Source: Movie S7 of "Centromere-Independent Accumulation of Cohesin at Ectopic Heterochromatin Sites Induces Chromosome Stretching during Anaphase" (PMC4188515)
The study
The authors use Drosophila melanogaster strains with rearranged chromosomes, in which large blocks of the heterochromatin normally found around the centromere sit elsewhere on the chromosome. They ask whether the position of this heterochromatin matters for cohesin, the complex that holds sister chromatids together, and for mitosis.

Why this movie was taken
It is one of a set of live recordings of dividing neuroblasts from third-instar larval brains, comparing wild type with different rearrangements. This strain carries T(2;3)ltX13, a translocation between chromosomes 2 and 3 that separates a large block of pericentric heterochromatin from the centromere. DNA is labelled with the histone H2AvD-mRFP1, shown here in cyan; it is the only channel, in a single panel. Brains were dissected and slightly squashed under a coverslip; the related figure's movies were taken by wide-field microscopy (100× objective) and deconvolved. The printed clock runs from 0 to about 16 min 51 s over 37 frames (about 28 s apart on average). No scale bar is visible.

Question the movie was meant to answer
How do the chromosomes behave when a neuroblast carrying this translocation divides?

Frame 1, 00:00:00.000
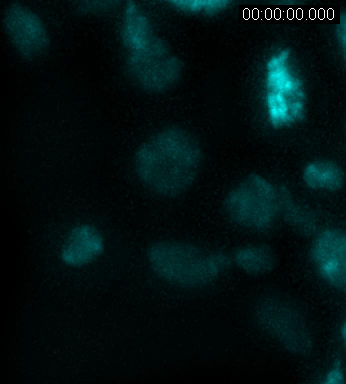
A larval brain neuroblast is already in mitosis. Its chromosomes carry H2Av-mRFP1, a histone variant built into nucleosomes, so the signal follows chromatin and brightens as it compacts. The compact, bright mass stands out against the dimmer, rounded nuclei around it, most of which look like interphase neuroblasts or their smaller progeny. The chromosomes have gathered into an elongated band resembling a metaphase plate seen roughly edge-on. One long side is fairly straight, while the other is ragged and fainter and an arm juts from one end, so this is late prometaphase or metaphase, and one frame cannot say which.

In a normal division, cohesin holds sister chromatids together while spindle microtubules pull their kinetochores toward opposite poles. Once all are attached, the checkpoint lets separase cut cohesin, and the sisters part. Pericentric heterochromatin normally concentrates cohesin beside the centromere. In this strain a large block of it has been moved away by the translocation, so the distant block may hold sister arms together for longer, or the centromere may be less well held. The test will be whether the arms separate cleanly at anaphase or lag and stretch. Spindle, kinetochores and cohesin are unlabelled, so their behaviour must be inferred from chromatin alone.

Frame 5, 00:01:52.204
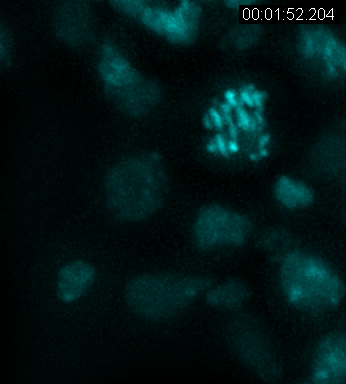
The neuroblast's chromosomes turn from a compact band into a field of separate short rods, and by the end of the interval the sisters are probably starting to part. The band broadens within 30 s, one rod stands apart at its edge by about a minute, and by 1:24 blunt, dense pieces fill a roughly round area. Total chromatin signal stays about the same, so the chromosomes are being seen from a new side or spread out rather than lost from view. A metaphase plate rolling from edge-on toward face-on would do this, and a wild-type neuroblast from the same study also turns from a bar into a ring less than a minute before its sisters separate. Late prometaphase movement would look similar.

At 1:52 the rods lie nearly parallel and in rows, with a thinner zone opening between the last row and the rest. Arms aligned along one axis are what poleward pulling on centromeres would give, so this is probably the first moment of anaphase. Premature loss of cohesion could also scatter the pieces, but it would not readily line them up, and single chromatids cannot be told from paired sisters here. The displaced heterochromatin is therefore only beginning to be tested.

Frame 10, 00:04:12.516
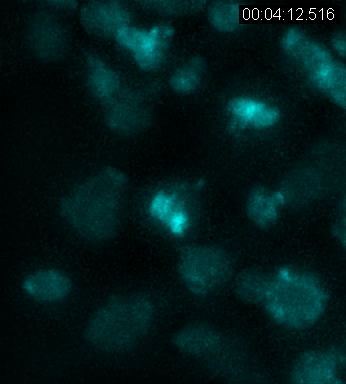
The neuroblast goes through anaphase, and most sister chromatids separate promptly while some chromatin lags. By 2:20 two sets have formed along the axis on which the rods had lined up, still joined by a thick central mass. By 2:48 most of that mass has moved with one set, while a thin thread reaches from the other set almost all the way across the gap. Between 2:48 and 3:16 this last visible link parts: the set that held the thread now has only short trailing arms, and its sister trails one long arm, faint in the middle with a thicker tip. Whether the tip is the same chromatin as the thread cannot be told at this frame interval. The arm then shortens only slightly but fades, until just a faint tip remains beyond the set at 4:12, as both sets compact toward telophase. In a wild-type recording from the same study, the two sets part cleanly and gather in their arms within about a minute.

Centromeres being pulled poleward while distal sister regions release late would stretch an arm this way. The displaced heterochromatin may be retaining cohesin there, but DNA entanglement or simply a longer translocated arm could also explain it. Whether the tip is still attached or has broken off is unclear.

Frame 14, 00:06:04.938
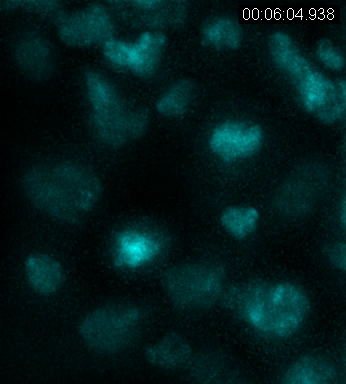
The neuroblast finishes anaphase and passes into telophase, with the end of its late chromatin still lying just outside one daughter set. The faint tip of the long arm keeps pace with that set as the set moves away, comes only slightly closer to it, and fades: it is weak at 5:36 and no longer distinct by 6:04. Moving with the set favours an arm still attached by chromatin too thin to see. But the tip never visibly reaches the set, so it may have been drawn in late, decondensed, left focus, or broken off and travelled alongside. No bridge is visible across the gap, so any persistent sister linkage was probably resolved, by late cohesin removal or by topoisomerase II untangling DNA.

The two sets move only slightly farther apart, as expected once most poleward movement is over. The set opposite the late arm spreads and becomes smoother and dimmer, probably beginning to decondense, while its sister stays compact and bright. Neuroblasts normally divide into a large neuroblast and a small ganglion mother cell, which could explain this difference. In other neuroblasts, trailing arms delay nuclear envelope reassembly (PMC5569077), which could too. Without cell outlines I cannot assign the daughters.

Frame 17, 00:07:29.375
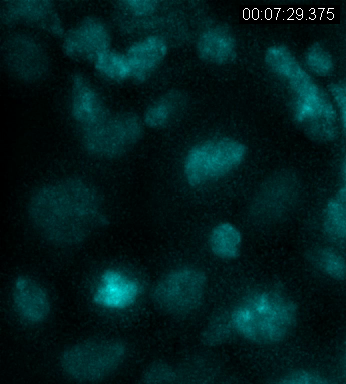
The daughters are moving through telophase at different rates. The set opposite the late arm keeps decondensing: its notched, bright chromatin becomes a smoother, broader and dimmer mass by 7:29, about a third larger in area, as expected when condensin-driven compaction is reversed and the nuclear compartment reseals and imports protein. Its sister, which trailed the late arm, remains compact, bright and angular. In other neuroblasts the envelope is remodelled rather than fully dismantled in mitosis, and after resealing the neuroblast nucleus grows strongly while the ganglion mother cell nucleus hardly grows (PMC8491657), so I now lean toward that assignment. Slower recovery after the late arm, or a difference in focus, remains possible.

The gap stays free of any visible bridge or stranded fragment, so the arm has left no lasting link, though its recovery was not seen directly. The two sets end slightly farther apart, perhaps as the cell elongates and divides, but neighbouring nuclei are drifting unevenly in this squashed tissue, and cytokinesis itself cannot be seen with a chromatin marker.

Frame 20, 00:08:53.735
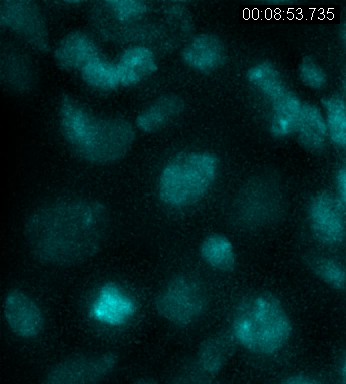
The daughter nucleus that was ahead in telophase is now rebuilding an interphase-like nucleus. Its H2Av-labelled chromatin changes steadily from a wedge into a fuller, smoother oval, with one blunt corner remaining, as expected if a resealed envelope is importing protein and the chromatin is swelling within it. The sister that trailed the late arm is still small, bright and angular, so the contrast between the two is growing. That fits a neuroblast nucleus beside a compact ganglion mother cell nucleus, although delayed decondensation after the lagging arm is not excluded.

No bridge or separate chromatin fragment appears between the daughters, so the delayed arm still seems to have left no lasting link visible at this resolution.

The two nuclei are now slightly closer together, mostly because the swelling one moved toward its sister. Relaxation after a brief cell elongation, recentring of the nucleus in its cell, or uneven tissue drift could each cause this. It does not point to a residual link, because sister nuclei also approach each other after division in a wild-type recording from the same study.

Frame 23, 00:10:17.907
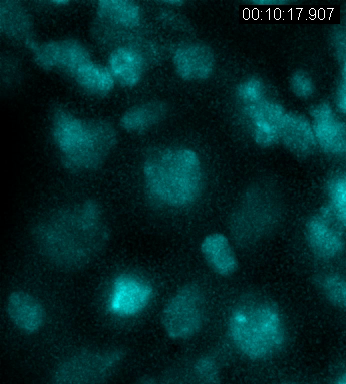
The daughter nuclei continue leaving telophase out of step. The larger one is still expanding: its oval fills out into a broader, more rounded mass with one blunt shoulder, which fits continued import and chromatin loosening behind a resealed envelope. Its sister, which trailed the late arm, now seems to be starting the same process. Its notched outline becomes fuller, but it barely enlarges and stays the brightest nucleus here. It is therefore not arrested, but slow growth of a small nucleus is what a normal ganglion mother cell would show, so this need not be a delay caused by the arm.

A dense focus persists in the compact daughter on the side facing away from its sister. Centromeres lead in anaphase, so this may be clustered pericentric heterochromatin, but H2Av cannot identify it.

The two nuclei draw closer again. The larger one drifts with nuclei beside it, whereas the compact one moves inward past nearly stationary neighbours, possibly recentring in its cell. No bridge or stray chromatin appears between them.

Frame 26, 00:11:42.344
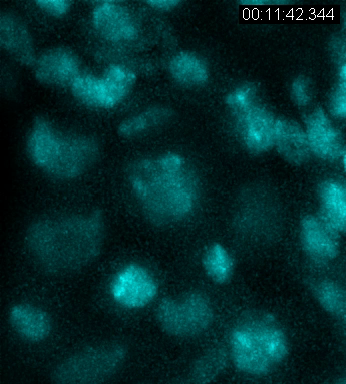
Both daughters keep rebuilding interphase nuclei, and the one that trailed the late arm is now clearly following. Its angular chromatin rounds into a smooth, slightly larger disc with a mottled interior. It remains one of the brightest nuclei here, so its DNA is still tightly packed. It is decondensing, which rules out an arrest, but a nucleus this small and dense still fits a ganglion mother cell, so the late arm need not have slowed it.

The larger daughter spreads and dims further, but no longer evenly: dense lobes stand out along the side facing away from its sister, with dimmer chromatin between them. As euchromatin loosens, pericentric heterochromatin probably stays compact near the old spindle pole, where anaphase left the centromeres (Rabl orientation). A nearby nucleus has similar foci, but H2Av cannot identify them or show where the displaced block lies.

The daughters draw closer again; the compact one moves inward while its neighbours hold or drift away, so tissue drift alone does not explain it. No bridge or stray chromatin is visible between them.

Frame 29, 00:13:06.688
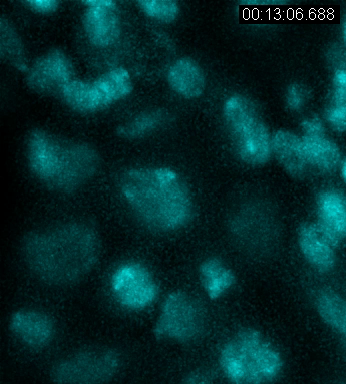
Both daughters continue toward interphase, but change is now slower. The larger nucleus has stopped visibly expanding and settles into a better-defined oval with one angular edge. Most of its chromatin is evenly dim, while a dense patch persists at that edge, facing away from its sister, with a fainter spot nearby. Lasting through the interval, the patch is more likely a stable compact domain than an uneven stage of decondensation, and probably includes clustered pericentric heterochromatin.

The daughter that trailed the late arm grows modestly, by about 15% in area, and dims as it does, so its chromatin is still loosening while its sister's has levelled off. Its mottled interior sorts into a dense patch against dimmer chromatin. That patch now lies on the flank rather than clearly opposite the sister, so it supports a Rabl arrangement less well; the nucleus may have rotated.

The larger nucleus drifts with its neighbours toward its nearly stationary sister, so this approach needs no active pull. No bridge or stranded chromatin is visible between them.

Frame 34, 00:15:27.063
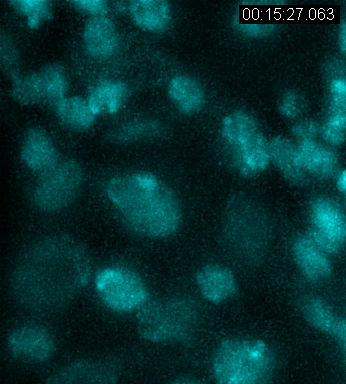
The smaller daughter is catching up with its sister as both settle into early interphase. The nucleus that trailed the late arm grows by roughly another fifth in area and dims relative to its sister, so its chromatin is still loosening, although it remains among the brighter nuclei and keeps its own patch on the flank. The larger nucleus has levelled off, with the same dense patch at the edge facing away from its sister, over otherwise even, dim chromatin. Patches that persist this long in both daughters are better explained by stable heterochromatin domains than by chromosomes still unpacking. H2Av cannot show whether they contain the block moved by the translocation.

Both nuclei become more elongated along roughly the same direction and shift sideways together, keeping nearly the same spacing. Shear in the squashed tissue, where neighbours also move and change shape, probably explains this better than a cell-cycle step.

No bridge or micronucleus-like fragment is visible. The delayed arm therefore seems to have slowed separation without preventing it, although a small loss or break would escape this marker.

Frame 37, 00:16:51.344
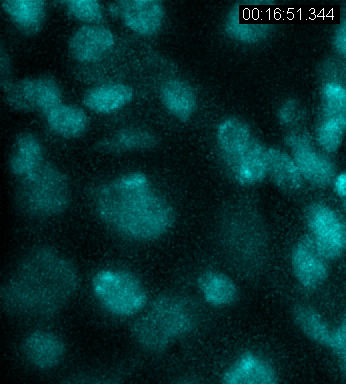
Both daughters remain in early interphase, with no further clear decondensation, so most post-mitotic nuclear rebuilding visible with H2Av seems to be over. In the larger nucleus, the dense patch facing away from its sister narrows from a rounded spot into a thin cap along the edge, and a fainter spot shows on one flank. Heterochromatin lying against the nuclear envelope would look like this, though a small rotation or focus change could produce the same shift. The nucleus that trailed the late arm keeps its size and flank patch, and its brightness changes little.

The larger nucleus also loses some of its elongation while neighbours drift and change shape, which supports tissue shear over a cell-cycle step.

No bridge or micronucleus-like fragment is visible between the daughters. In this cell, then, the translocation accompanied a stretched, late-separating arm but no visible failure of segregation; the arm's final recovery was not seen. Retained cohesin in the displaced heterochromatin remains a plausible cause, but testing it needs many cells beside wild type and labelled cohesin or heterochromatin.

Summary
A larval neuroblast begins at an apparent metaphase plate, its chromosomes marked by H2Av-mRFP1 (0:00). Cohesin normally holds sister chromatids together until separase cuts it; microtubules then pull the centromeres poleward, with the arms following. The plate opens into separate rods, probably turning as it does, and the rods lie parallel by 1:52, the likely start of anaphase. Two chromosome sets are present by 2:20, joined by thick central chromatin, which thins to a thread by 2:48 and parts by 3:16. One set then trails a long arm with a faint middle and thicker tip. The arm fades more than it shortens; its tip travels with the set and is no longer distinct by 6:04.

The daughters then rebuild nuclei at different rates. One is already spreading and dimming by about 5:00–6:00, probably through nuclear import and chromatin decondensation, and stops expanding by about 13:00. The daughter that trailed the arm stays compact and angular until about 10:00, rounds up by 11:42, and goes on slowly growing and dimming until about 15:30. Dense patches remain in both. Cohesin, spindle and envelope were unlabelled, so their roles are inferred.

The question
The movie answers partly. In this neuroblast most sister chromatids part promptly, but some chromatin separates late: central chromatin still links the sets at 2:20–2:48, and a long arm trails from 3:16. In a wild-type recording from the same study the sets part cleanly and gather in their arms within about a minute. No bridge or separate fragment is visible later, so segregation looks delayed rather than failed. But the arm's tip faded before it visibly rejoined its set, so a small break or loss could escape detection.

The movie does not show why. Cohesin retained in displaced heterochromatin would fit, as would DNA entanglement or a longer translocated arm. The chromosome is unidentified, and one cell beside one wild-type recording cannot establish how often this happens.

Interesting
First, the daughters decondense out of step (4:40–15:27). Neuroblast versus ganglion mother cell fate is the likelier cause: other neuroblasts produce a growing neuroblast nucleus and a small, differently packed sister (PMC8491657), a wild-type recording here shows similar inequality, and in the inversion recording the daughter whose arm trails longest becomes the larger, dimmer nucleus. Trailing arms are also known to delay nuclear envelope reassembly (PMC5569077), so a contribution is possible. Fate and envelope markers would separate these.

Second, the last link is a thread from one set (2:48), yet the long arm with a thicker tip then belongs to the other (3:16). The tip could be a still-compact block or a site of last sister contact, and tension may thin the middle. I have low confidence, because focus and frame interval matter. Labelling the displaced block, cohesin and topoisomerase II would test this.

Third, a dense patch persists in the larger daughter, facing away from its sister (11:42–16:51). Clustered pericentric heterochromatin in a Rabl arrangement is likely but unproven; the smaller daughter's flank patch fits less well. HP1 and centromere markers, with a probe for the moved block, would show whether it rejoins the cluster.

